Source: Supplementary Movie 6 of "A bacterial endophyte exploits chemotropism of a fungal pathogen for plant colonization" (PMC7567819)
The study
The authors grow the root-associated bacterium Rahnella aquatilis (isolate Ra36) with the fungal pathogen Fusarium oxysporum f. sp. lycopersici (Fol) and tomato, and examine how the three interact.

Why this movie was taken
It belongs to an assay in which Ra36 and Fol are spotted together on a soft-agarose plate, with a tomato seedling on the other side of a 5-mm gap free of medium. This movie is from the stage after hyphae have contacted the root; a companion movie covers the stage before contact. Ra36 carries the red fluorescent protein RFP. Contrast is inverted, so RFP signal is dark on a light background; the fungus has no separate colour here. Single panel, fluorescence stereomicroscope. Green dashed lines mark the root edges (root in the upper part), the blue dotted line marks the liquid film bordering the root, hyphae lie below, and arrows point to places on the root surface. 300 frames over 2 min 29 s, about 0.5 s apart; no printed clock. Scale bar 100 µm.

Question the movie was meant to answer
Where are the bacteria relative to the hyphae, the liquid film and the root, and does this change over the recording?

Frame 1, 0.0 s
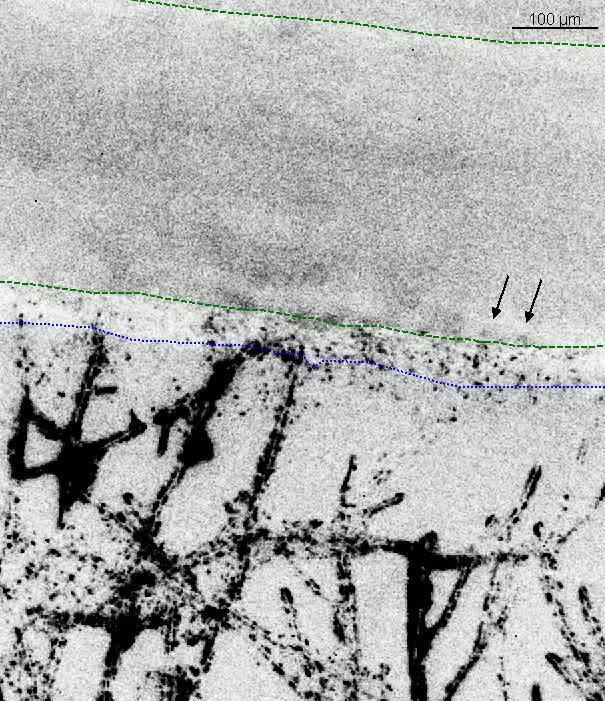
Three partners meet here: a tomato root, Fol hyphae that have crossed a medium-free gap to reach it, and Ra36 bacteria whose RFP reveals where they are. Fol grows by extending hyphal tips and can bridge air. A swimming bacterium needs continuous liquid, and in other fungus-bacterium pairs flagellated cells swim through the liquid layer on hyphae (PMC5780524). The movie tests whether Ra36 on Fol can pass into the liquid bordering the root and onto the root surface.

At the start, bacteria already occupy the whole route. They line the unlabelled hyphae, in places as paired rows along both flanks, so the bacteria largely trace out the fungal network. Where hyphae cross or run close, signal fills concave-sided webs, probably bacteria crowded into water held there by capillarity, though saturation hides single cells. Several coated hyphae reach the root-bordering film, where separate spots, single cells or small clusters, are scattered, densest from the central contacts toward the arrowed sites. Spots also lie between hyphae, so some cells are off the fungus. The broad, diffuse signal across the root is probably autofluorescence or scatter, but the compact soft patches near its edge could be bacteria on the curved surface, out of focus. One frame cannot tell swimming cells from attached ones, or show which way they travelled.

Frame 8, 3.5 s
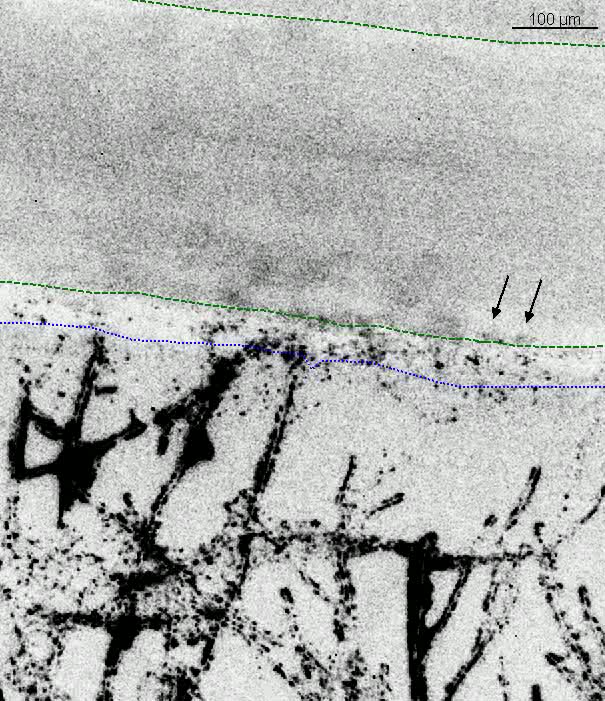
Ra36 is partly on the move and partly held within the liquid it already occupies, while the fungal scaffold stays put. In the root-bordering film, many spots change place from one frame to the next, but about four in ten are still within roughly 2 µm of a spot two seconds later, far more than chance would give. Some cells are therefore probably stuck or resting among swimmers. The hyphal paths and the large saturated webs hold their outlines; tip growth is far too slow to register here, and movement inside the webs would be hidden. Neighbouring spots change differently rather than shifting together, which favours swimming over bulk flow, though individual swimmers cannot be followed at this frame spacing.

The clearest change is at the crowded hyphal crossing farther from the root. Between 1 and 2 s a compact bacterial mass there is reshaped, and cells then fill the space beside it, bounded by a thin straight row. The abruptness hints that water between the hyphae shifted and carried cells with it, but a burst of swimming along a thin unlabelled hypha could look similar.

Bacteria remain spread through the root film, with no clear net gain at the arrowed sites.

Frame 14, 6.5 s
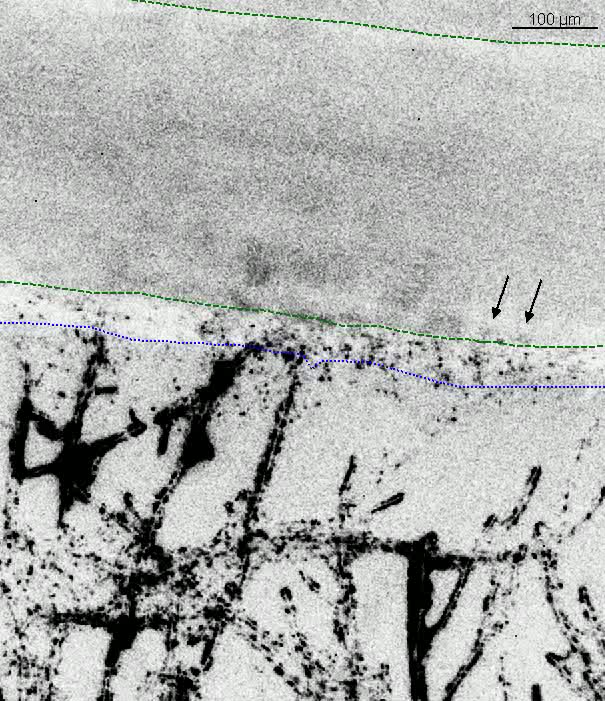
Ra36 at the crowded hyphal crossing is spreading from packed bands into a looser sheet, which supports a mobile water film between hyphae there. At 3.5 s a dense diagonal band of cells joins the crossing. It breaks up mostly between 4.5 and 5 s, when a thin straight row of cells briefly spans the space. By 6 to 6.5 s that row is gone, and separate spots and clumps fill the area up to a curved edge. A shifting meniscus probably rearranged the cells while swimming dispersed them; the movie cannot separate the two.

The large saturated webs nearer the root keep their outlines, but the slender arm reaching from one toward its neighbour thins near its forked end, so fewer cells now lie in that narrow neck, perhaps because its liquid drained or they swam out.

In the root-bordering film, spots keep rearranging without a clear net gain, including at the arrowed sites. Nothing here shows cells from the distant crossing reaching the root.

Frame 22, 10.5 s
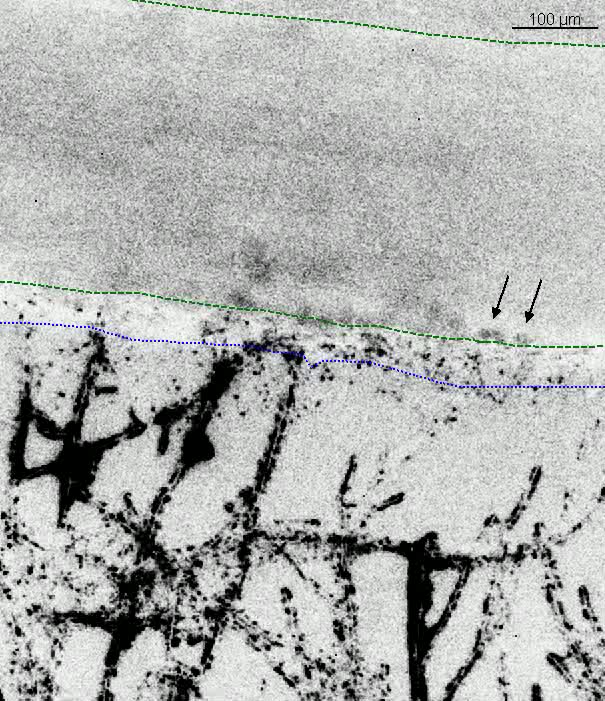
Ra36 now gives its first sign of activity on the root side of the film. A compact spot darkens at the root edge just before the arrowed sites at 8 to 8.5 s, then fades. From about 7.5 s a softer patch strengthens at the first arrow and is clear by 10.5 s; the second arrow keeps only the faint smear it had from the start. These are probably slightly out-of-focus bacteria on or over the curved root surface; whether they are the same cells, and whether any attach, is unresolved.

Where the central hyphae meet the film, the dense coat loosens: the large web's tip draws back slightly, leaving separate cells between it and the film, and the neighbouring hypha's coat thins near its root end. Cells may be swimming into the film, or the hyphal liquid may be receding.

At the distant crossing, a diagonal band re-forms by 8.5 to 9 s and loosens again, so the earlier spreading was part of continual rearrangement, not one-way dispersal.

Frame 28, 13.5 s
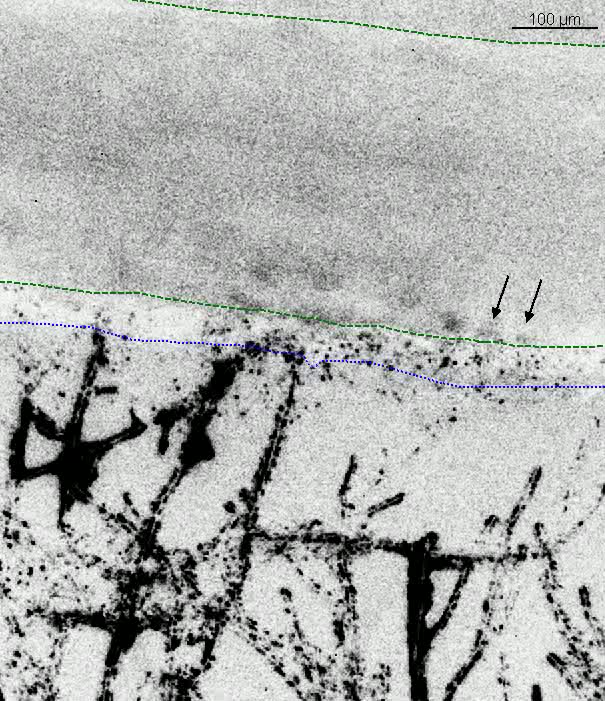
Ra36 again comes and goes at the root surface instead of steadily accumulating. The patch at the first arrow weakens but has not quite gone by 13.5 s, and the faint smear at the second arrow does not change, so neither gives evidence of lasting attachment. At 13 s a compact patch darkens on the root edge just before the arrows, close to where one appeared at 8 to 8.5 s, and is still there at 13.5 s. Bacteria probably pass repeatedly through the thin liquid on this curved surface, though drift in and out of focus could contribute.

Around the central hyphae, the bacterial coat keeps thinning. Pale hyphal cores now show between flanking rows of cells, and the large web's neck opens into separate cells while its broad base holds. Local liquid loss or cells swimming away would both fit.

At the distant crossing, cells line up as a narrow band at 11 to 11.5 s and loosen by 12 s, another gathering and dispersal, perhaps along a water edge or a thin unlabelled hypha.

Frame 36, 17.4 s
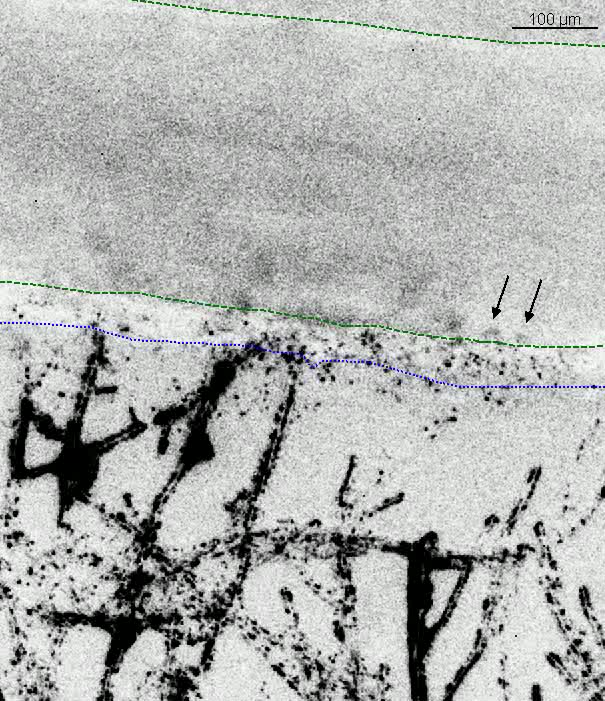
Ra36 is spreading along a wider liquid path between hyphae, which fits a mobile water film. At 13.5 s, cells form a narrow, dense row along the cross-link beside the central hypha. From about 15.4 s this row opens into a broader band of separate cells. On the hypha's other side, scattered cells gather into a curved row by 16.9 to 17.4 s, so an almost continuous bacterial arc joins the distant crossing to the cross-link. A shifting meniscus may have reshaped both sides, with swimming loosening the cells; swimming within unchanged liquid is the alternative, since the water is not visible. The hyphae themselves stay put.

The large central web keeps its base, while rows of cells now link its tip to the root film, so the earlier drawing-back was not lasting.

On the root, the patch before the arrows weakens after 14 s, and the first-arrow patch falls back to about its starting level. Soft patches above the central contacts strengthen around 14 s, then partly fade. Changes this rapid are expected of out-of-focus bacteria on the surface, not of autofluorescence. The arrowed sites show no clear gain.

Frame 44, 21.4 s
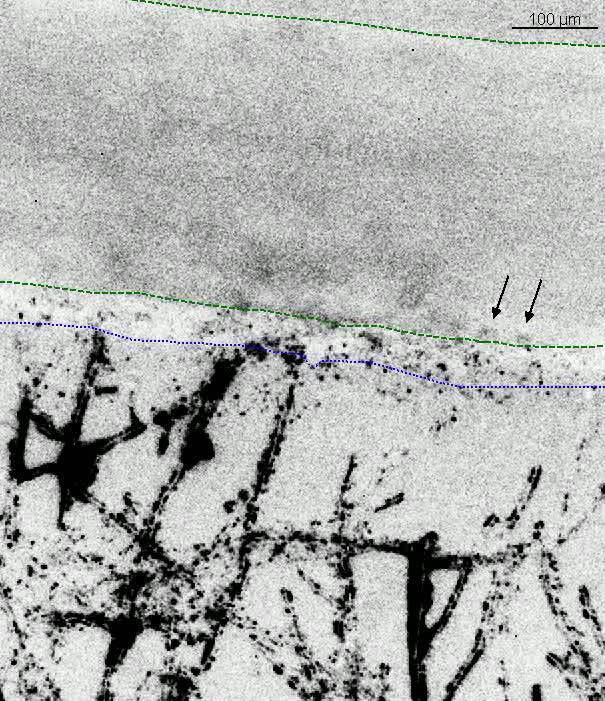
Ra36 along the cross-link is being gathered back onto the hypha, so the widening at 17.4 s did not last. The broad band of separate cells first breaks into clumps by about 18.9 s, then tightens to a narrow, dense row by 20.9 to 21.4 s, much as it looked at 13.5 s. Many cells shift together while the hyphae stay put, which fits a thinning water film whose retreating edge herds them, though local swimming could contribute.

On the other side of the central hypha, the curved row shifts and sharpens until about 19.9 s, then breaks into scattered cells, so the two liquid pockets need not change in step.

The large web keeps its base, but its link to the root film loosens again. Bacteria still rearrange within that film.

On the root, a new soft patch strengthens from about 18 s well behind the film, between the central contacts and the arrows. It is probably a defocused group of bacteria, and so an early gain on the root surface. The patches above the central contacts persist, the patch before the arrows fades, and the arrowed sites show no clear gain.

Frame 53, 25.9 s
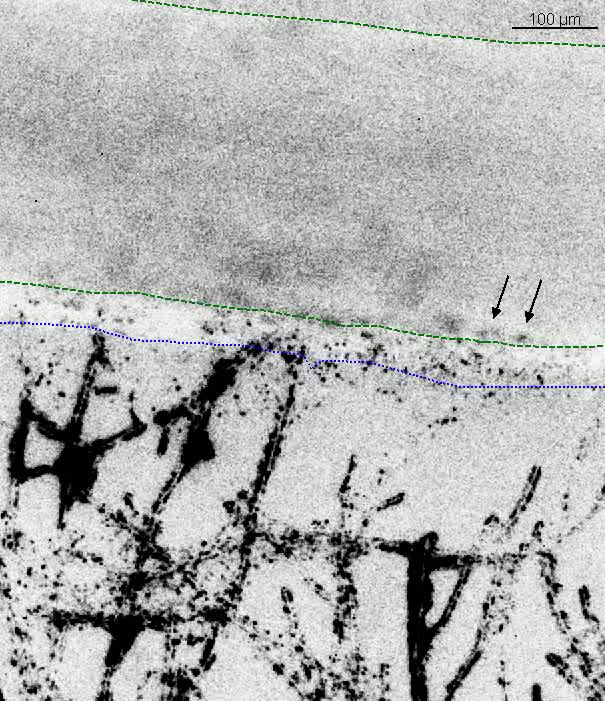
Ra36 now makes its first strong gain at an arrowed root site. Signal at the second arrow rises more than threefold from about 22 to 25 s and stays as a compact patch to 25.9 s. The first arrow only flickers: a compact patch darkens on the root edge just before the arrows at 24.4 s, a sharp one appears at the first arrow at 24.9 s, and this has softened by 25.9 s. Cells at the second site are perhaps being held, while those nearby pass through thin liquid on the root surface; the frames cannot show whether these patches share cells, nor whether any attach. The soft patches above the central contacts persist, and the newer one between them and the arrows strengthens.

Along the cross-link, the narrow row loosens again by about 23.9 s and stays broader and patchier. On the central hypha's other side, scattered cells gather into an oblique row by 24.4 s, with cells filling the area behind it by 25.9 s. This restores the arc to the distant crossing and may mark a returning liquid edge that confines swimming cells. Bacteria remain spread through the root film.

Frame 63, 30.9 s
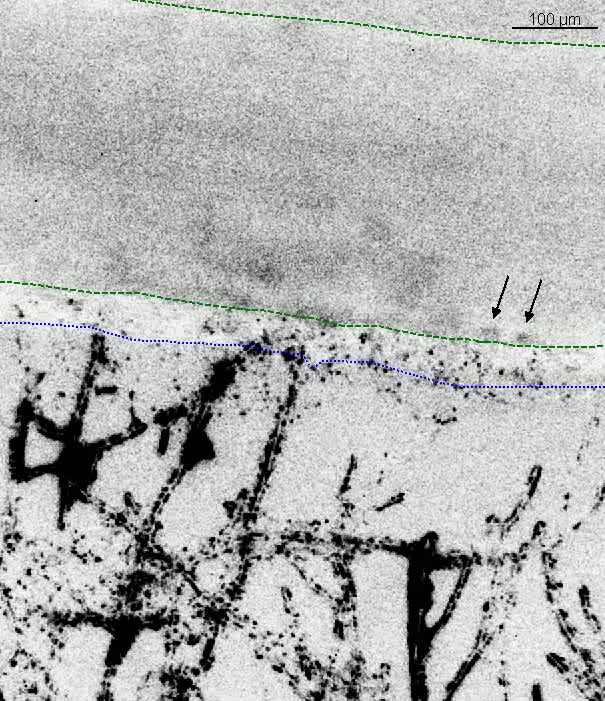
Ra36 keeps a foothold at the second arrow while the first remains almost empty. The second-arrow patch peaks near 27 s and weakens by 30.9 s, but stays at more than twice its early level, so some cells are still held or replaced there. The first arrow shows only a weak smear. The patch just before the arrows darkens at about 26.5 to 27 s and again near 29 s, fading each time, as brief visits or focus changes would.

At the distant crossing, bacteria swap one line-up for another. The oblique row linking the crossing to the central hypha is gone by 26.9 s, replaced by a band slanting the opposite way. That band loosens by 28.4 s and tightens again into a narrow row by 30.9 s, with few cells in the space beside it. A meniscus may pin there and collect cells, or a thin unlabelled hypha may guide them; the liquid itself is not visible.

Along the cross-link, bacteria pack into a more continuous row toward the large saturated web farther along it, while a thin curved row bridges to the neighbouring hypha by 30.9 s. Bacteria in the root film keep rearranging without clear net gain.

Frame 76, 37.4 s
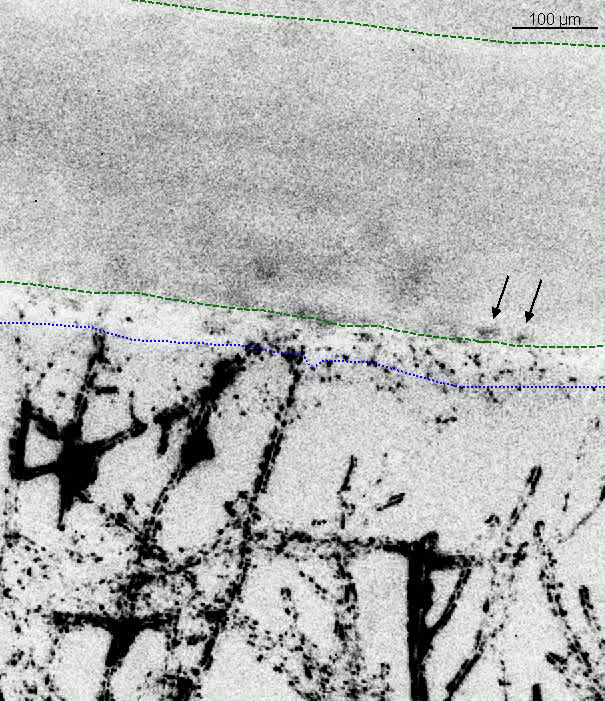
Ra36 begins to build up at both arrowed root sites. From about 32 to 33 s the first-arrow patch darkens step by step and by 37.4 s carries roughly three times its signal at 30.9 s; the second-arrow patch regains the level it reached near 25 s. Earlier first-arrow patches faded within seconds, so a rise sustained over 5 s suggests that cells are arriving faster than they leave, though attachment is unproven.

At the distant crossing, the narrow row seen at 30.9 s loosens as cells spread toward the central hypha; a band with the old slant partly re-forms at 33.9 s, then breaks up. By 37.4 s cells trace a thin oblique row to the central hypha, restoring the arc seen around 24 to 26 s. The return of similar paths between fixed hyphae suggests a lasting guide, either a water edge held between the same points or a thin unlabelled hypha.

Beside the central hypha, a small packed cluster opens into a ring of cells around a pale centre by 36.4 s, perhaps because cells left its middle or its liquid thinned.

In the root film, countable spots begin to thin out, by roughly a tenth since the start.

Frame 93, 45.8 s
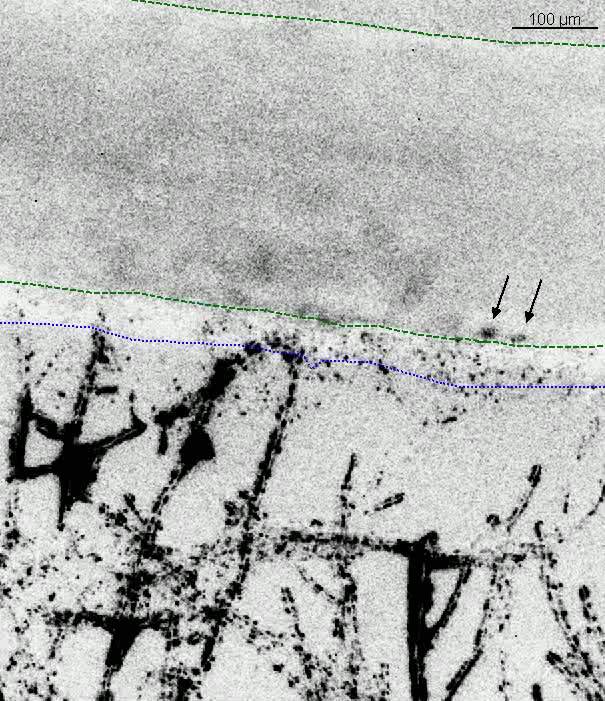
Ra36 keeps accumulating at the first arrowed root site. The patch that built up from about 33 s remains in place throughout this interval and gains about half as much signal again, with a sharp step near 45 s that leaves it dark and compact. The second-arrow patch persists at an unchanged, lower level. This favours bacteria lingering in surface liquid or beginning to attach, although replacement by new arrivals is still possible.

At the distant crossing, the oblique row loosens by 38.9 s. Cells then regroup as a curved band around a pale space near the lower web, and by 45.8 s this too has broken into scattered clumps, extending the irregular gathering and dispersal.

Below the arrows, a few cells briefly line up just outside the marked film border around 44 s. Cells have been present there from the start and the outer limit of the occupied zone holds within about 10 µm, so the real liquid edge probably lies slightly beyond the drawn line.

The large webs hold, and the film as a whole shows no net gain.

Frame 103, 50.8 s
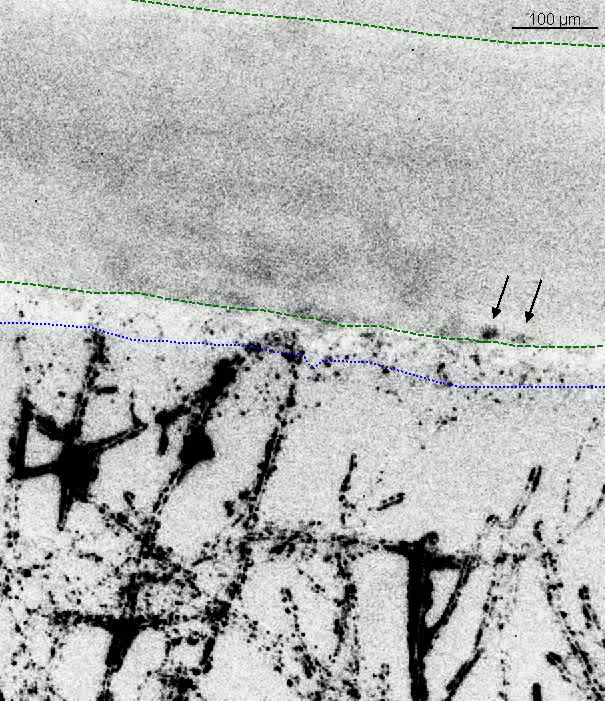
Ra36 now holds a place on the root and slowly adds to it. The patch at the first arrow stays in the same position throughout this interval and darkens a little further, extending the stay noted at 45.8 s, while the second-arrow patch stays at its lower level. Such constancy beside moving neighbours favours cells held in a surface pocket or attaching, although an exchange of cells with arrivals slightly ahead of departures could look the same.

At the distant crossing, bacteria clump by 46.8 s, then by 48.3 s form an oblique row to the central hypha and an arch around a pale space beside the lower web. The row becomes patchy afterwards, while the arch persists as a looser band, perhaps as cells gather along a liquid edge or thin hypha and leave it again.

Near the root, the central hypha's coat thins to separate cells, so its liquid may be draining or cells may be swimming into the film. The film itself shows no gain: countable spots keep declining slowly.

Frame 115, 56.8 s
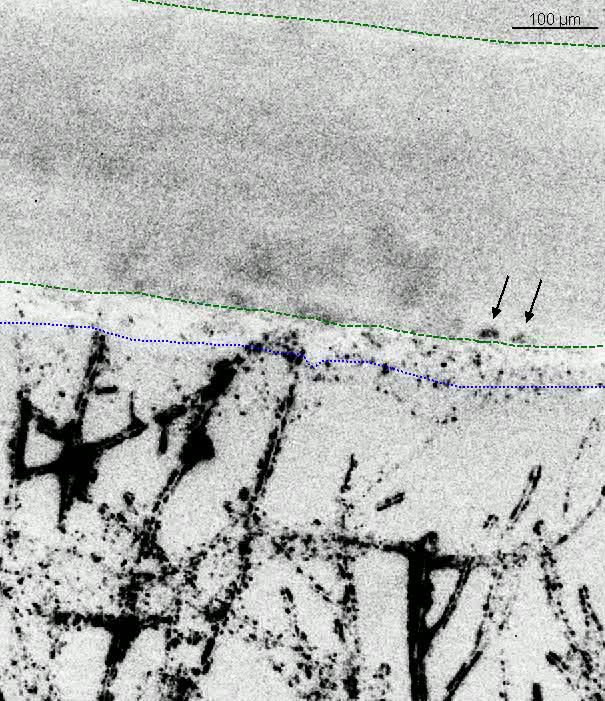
Ra36 keeps its foothold on the root while cells farther back continue to rearrange. The first-arrow patch stays in place for another 6 s, now about 20 s in all, and ends as a small arc at nearly steady strength. The second-arrow patch is slightly clearer. Neither patch spreads along the root, so bacteria are probably confined to small surface pockets or attaching there, though exchange with the film remains possible.

At the distant crossing, cells line up at 51.8 s as a sharp, dense diagonal row, which breaks up within about a second or two. By 54.8 to 55.8 s a curved row with the opposite slant rises to the central hypha, then loosens into scattered cells by 56.8 s. Cells thus gather along one path or the other within a second or two; a relocating liquid edge or bursts of swimming along thin hyphae could both do this, and nothing here reports the liquid.

The large webs hold their cores, and the central hypha's coat stays thin near the root. The root film remains populated, with fewer countable spots than at the start.

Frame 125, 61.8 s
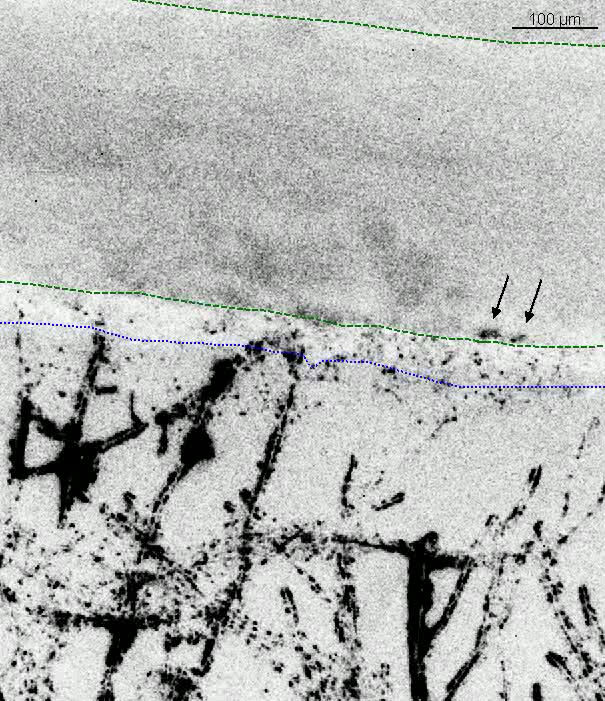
Ra36 now builds at both arrowed root sites. The first-arrow patch stays in place for another 5 s, about 25 s in all, and the second-arrow patch, present at a lower level since about 25 s, strengthens from about 59 s into a small dark arc. Neither spreads along the root, so cells are probably held in separate surface pockets or attaching; exchange with the film and focus changes are still possible.

At the distant crossing, scattered cells gather by 59.3 to 60.3 s into a curved row rising to the central hypha. By 61.8 s it has loosened, and cells line up on the opposite slant, again along paths used before. Along the cross-link, the broad band draws into a thin, nearly continuous row toward the lower web, while cells nearer the central hypha bunch into a loose arch. The central hypha's coat also looks narrower, so its water film may be thinning.

The large webs hold. The root film is still populated, but its spots are about a fifth fewer than at the start, so the gain on the root is not matched by one in the film.

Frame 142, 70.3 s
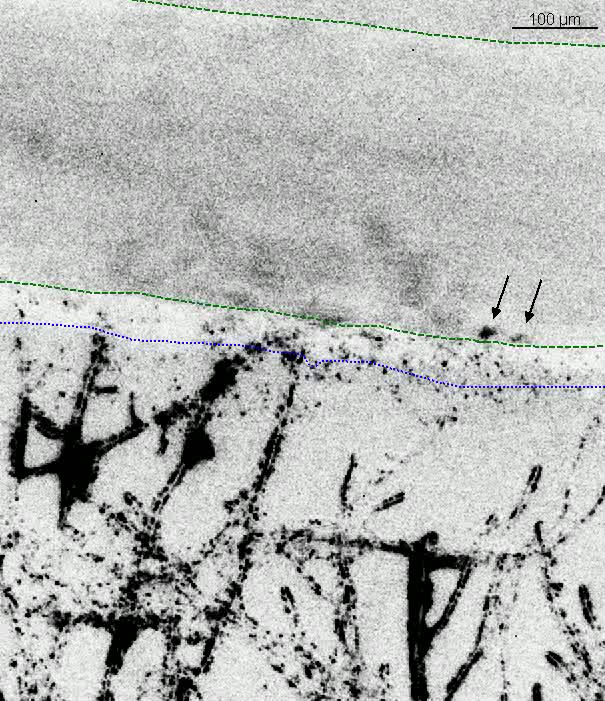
Ra36 keeps its place at both arrowed root sites. The first-arrow patch varies in density but stays put, now for more than 30 s: it dips around 67 s and is dark and compact again by 68.8 to 70.3 s, favouring held or attaching cells over a brief visit. The second-arrow arc softens in outline, yet its signal hardly falls, so cells there probably spread or shifted slightly within the same spot rather than leaving. Above the central contacts, the soft patches change shape, and another becomes clear on the root behind them by 67.3 s, which strengthens the case for out-of-focus bacteria on the root surface.

At the distant crossing, cells leave the slant seen at 61.8 s, form a sharp row rising to the central hypha by 65.8 s, then scatter and leave only a thin chain there by 70.3 s. Along the cross-link, the thin row breaks into separate cells. A liquid edge pinning and releasing between fixed hyphae would fit, as would swimming along fixed tracks. The root film shows no net gain.

